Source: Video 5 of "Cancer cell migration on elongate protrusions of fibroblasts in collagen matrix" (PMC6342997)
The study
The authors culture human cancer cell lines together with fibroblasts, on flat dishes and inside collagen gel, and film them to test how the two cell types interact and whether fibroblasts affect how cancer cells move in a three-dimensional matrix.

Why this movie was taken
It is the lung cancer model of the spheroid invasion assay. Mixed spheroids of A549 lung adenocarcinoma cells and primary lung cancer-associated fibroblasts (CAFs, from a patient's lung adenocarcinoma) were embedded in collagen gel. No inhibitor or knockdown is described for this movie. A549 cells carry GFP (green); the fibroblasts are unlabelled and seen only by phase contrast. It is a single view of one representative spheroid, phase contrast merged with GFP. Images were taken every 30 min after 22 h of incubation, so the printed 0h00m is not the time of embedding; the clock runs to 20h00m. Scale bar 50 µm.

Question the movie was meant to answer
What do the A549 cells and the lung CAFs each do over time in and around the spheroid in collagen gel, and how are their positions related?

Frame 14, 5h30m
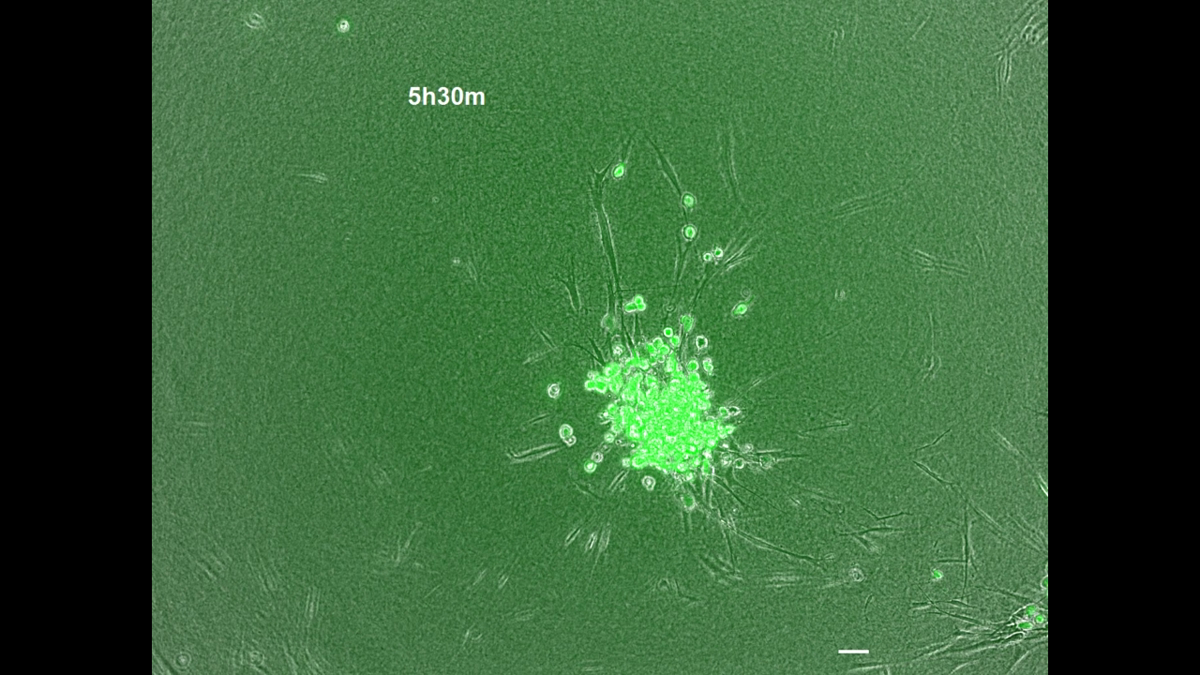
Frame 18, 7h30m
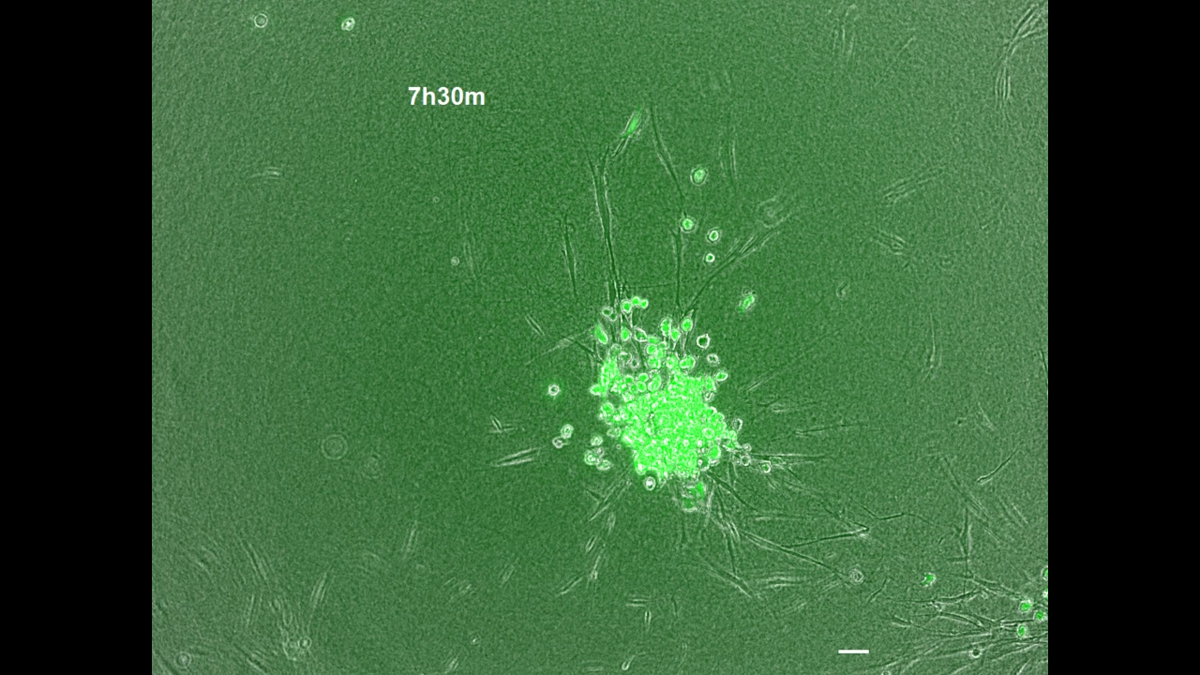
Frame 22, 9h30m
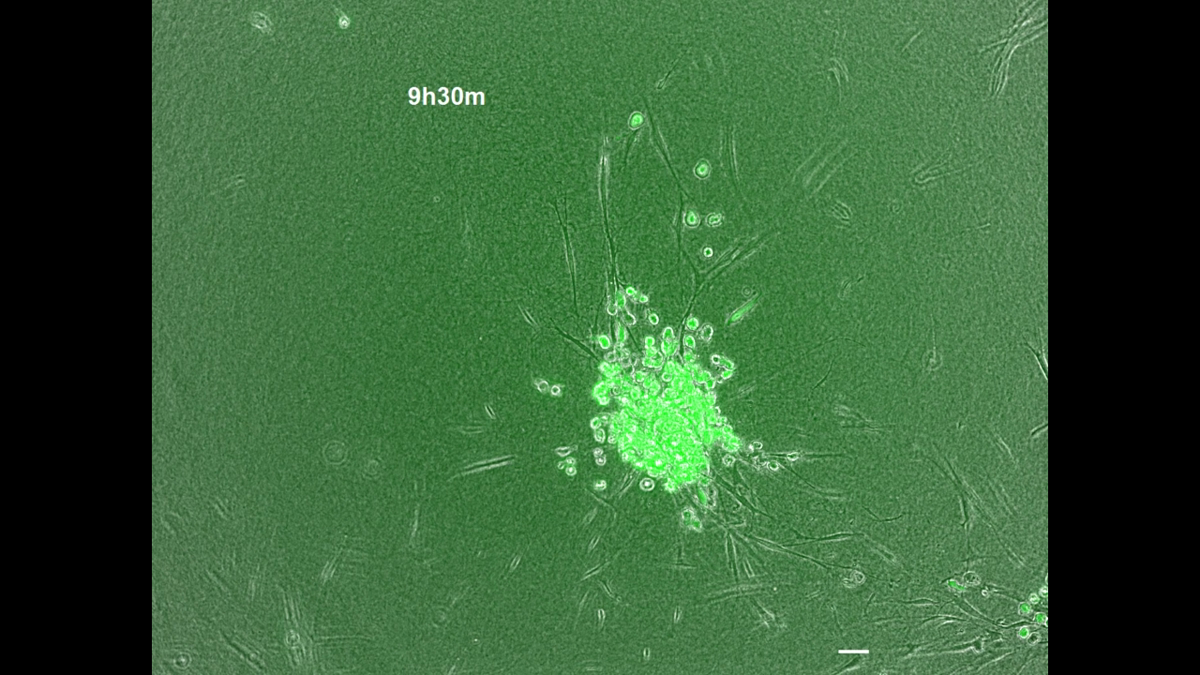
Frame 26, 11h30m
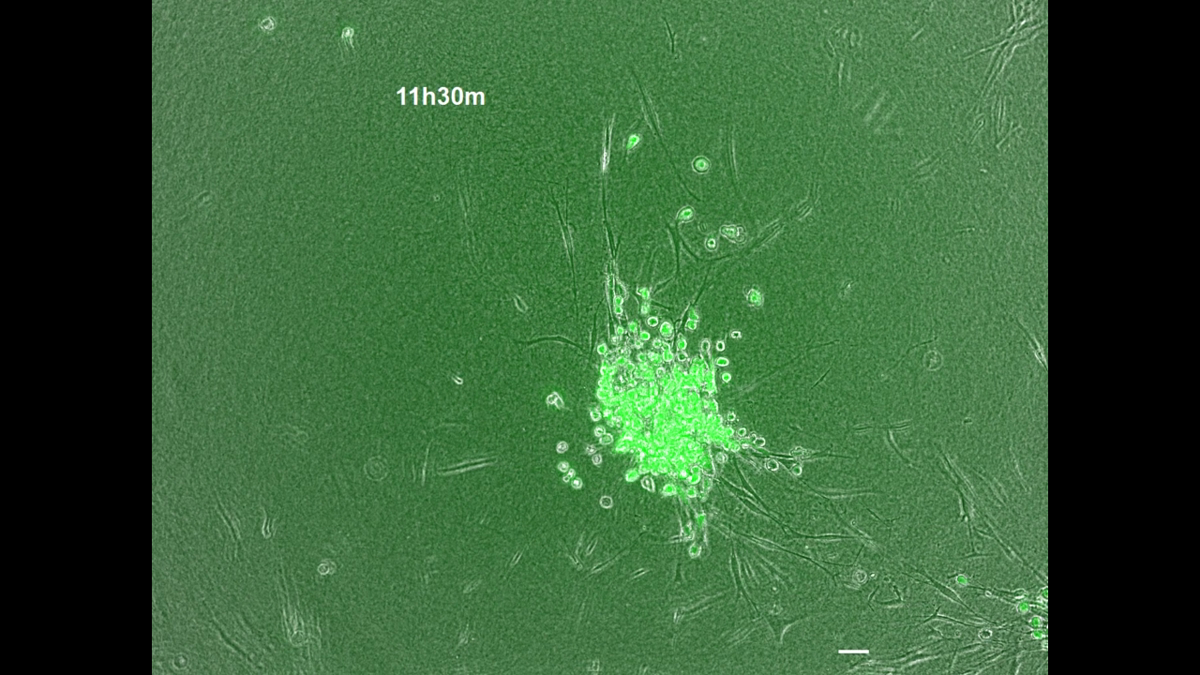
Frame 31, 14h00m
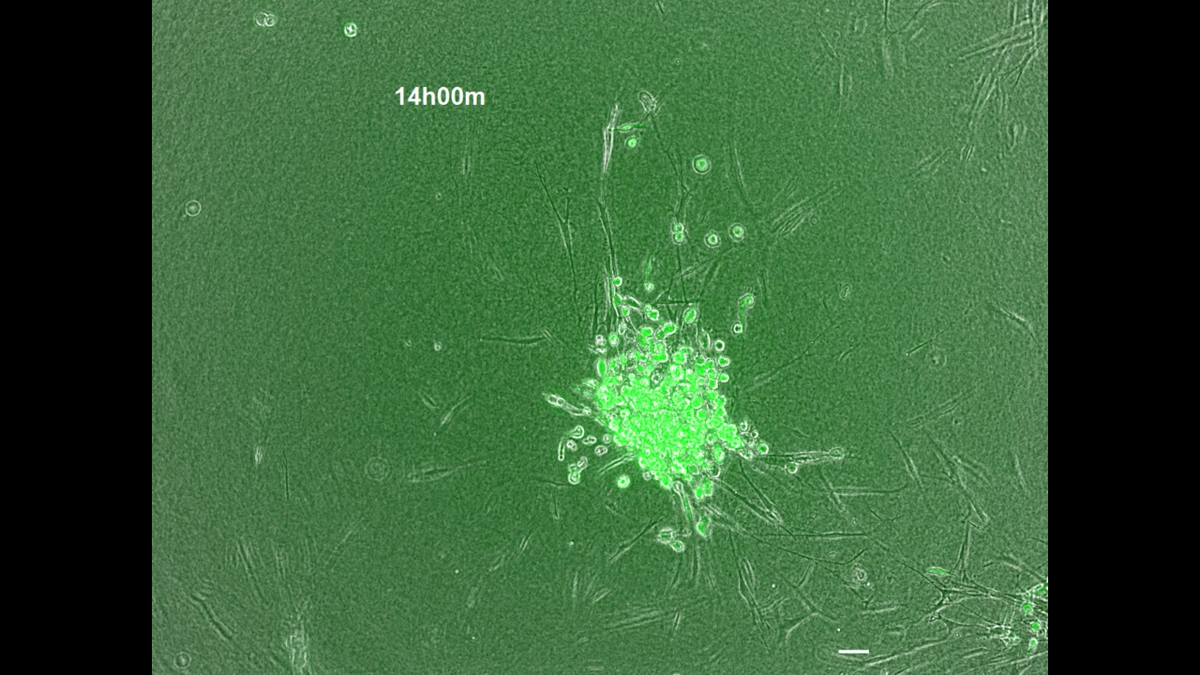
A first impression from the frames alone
An escaped A549 cell re-enters the spheroid by first sending a long process back to the core. Seen: one A549 cell clears the rim by 4h00m and shuttles outside for hours. It extends GFP-filled processes toward the core from about 14h00m and reaches the rim by 15h00m. Its body then slides along that process, forming a spindle nearly 100 µm long at 15h30m, and merges by 17h00m. The process leads and the body follows, so this looks like active crawling or homing rather than passive recoil. Known: invasion assays usually score outward movement and would miss re-entry. Inference: recapture by cell–cell adhesion, or contact guidance with no built-in direction. Re-entry would lower net invasion even when cells are motile.

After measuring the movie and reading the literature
An escaped lung cancer cell crawls back
One lung cancer cell that had left a tumour ball wandered outside it for about ten hours, then stretched a long arm towards the ball and slid back to its edge; why it turned back is not known.

What cannot be tested comes first: one focal plane, unlabelled CAFs and one cell. Whether the cell truly joins the rim, what its tip touches and why it turns are therefore open.

What is seen is clear. One GFP-labelled A549 cell on the upper-right flank leaves as a spindle 94 µm long at 4h30 and moves from 142 to 254 µm from the spheroid centre. It comes in to 200 µm, goes out to 267 µm, then returns. A stub at 13h00 becomes two prongs at 13h30. One is kept; its tip reaches about 139 µm by 15h00 while the rear stays near 250 µm, and only then does the rear come in. By 17h30 the cell lies at the rim, centroid near 134 µm. A round cell beside the path stays put, so stage drift or bulk gel motion does not explain it. This is 1 cell; no secure full return was found in Videos 3, 4 or 7 (0 of 3).

Is it homing? Mixed evidence. Against homing: the first inward trip also had a core-directed process and was abandoned; processes point outward on outward runs; and detached GFP cells show no inward bias in 22 tracks here or 18 in Video 4. An unbiased walk fitted only to the earlier steps returns to 165 µm in 16-43% of runs, or 10-22% if free in three dimensions. For homing: the last run, 262 to 150 µm in ten steps, happens in only 0.5-13% of those runs. It was picked after the fact, so it proves nothing, but it keeps attraction alive. My test of whether the process predicts the next step failed its control. I favour active back-and-forth crawling, with chance return, at about 55%.

Fibroblast guidance is a real alternative or partner. No strand is resolved under the cell for most of its time outside, yet strands lie within about 17-33 µm of the last leg, and the paper's A549 cells reverse on strands.

The source paper reports reversal and reciprocating cells in text, Fig. 3d and Video 4. Fig. 3e and Fig. S4 give stills only, and I found no mention of re-entry. The nearest outside paper opened, PMC4366230, describes 'dervish' cells that leave aggregates in Matrigel and rarely enter small ones, passing through. What is left as new is one A549 cell coming back to a CAF-containing spheroid and still at its rim about an hour later, after which it is not followed. It is best read as a far case of known shuttling.

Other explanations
1. Guidance by a CAF strand or a track left by one; about 25%, compatible with the best reading. For: strands lie about 17-33 µm from the last leg (f33-37) and one unlabelled strand runs beside the cell in f30-34; A549 cells reverse on strands in Video 4. Against: no strand resolved under the cell for most of f13-29. Out-of-focus strands or cell-free fibronectin cannot be excluded.

2. Homing or attraction (chemical, mechanical, adhesive); about 15%. For: of two prongs at f30 the one kept reaches the rim; the final run is fast and straight for an unbiased walk (0.5-13%). Against: first inward excursion abandoned (1 of 2 completed), no cohort bias, n = 1.

3. Passive recoil or gel pull; about 2%. Against: stationary neighbour, tip advances for about 2 h before the rear moves.

4. For the merge only: the cell passes above or below the rim, or identity is lost there; about 10-15%. Not testable in one plane.

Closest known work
PMC6342997 (source; opened in passages): same assay and cells; A549 reversing on fibroblast strands. Left over: arrival back at the spheroid after hours outside, with no strand resolved for much of the way.

PMC4366230 (opened in passages), nearest outside paper: in Matrigel tumour aggregates, 'dervish' cells leave and move at over 25 µm/h, mostly do not reintegrate on contact, and rarely enter small aggregates and exit on the other side; 'probe' cells extend and contract. Same: single tumour cell leaving and entering an aggregate. Differs: other lines, Matrigel, much later times, no fibroblasts, entry not followed by staying.

PMC6590889 (opened by keyword; nothing on re-entry returned): abstract only, fibroblasts speed MDA-MB-231 aggregation and coalescence.

PMC8378843 (opened): A549 spheroids on collagen; only the opening was returned, nothing on return.

PMC8887745 (not opened; abstract): spheroid invasion simulated as Brownian diffusion guided by fibres.

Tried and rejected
Automatic tracker jumped into the core; replaced by seeded segmentation. First cohort detector picked up background speckle (115 tracks); replaced. Process-asymmetry correlation (rho 0.61, 17 of 22 signs) failed the circular-shift control. First random-walk estimate (31-42%) was fitted partly on the return itself; replaced by a held-out version giving 16-43% to 165 µm and only 0.5-13% for the final run. Whole-window segmentation merged with the spheroid at f34, f37, f38.

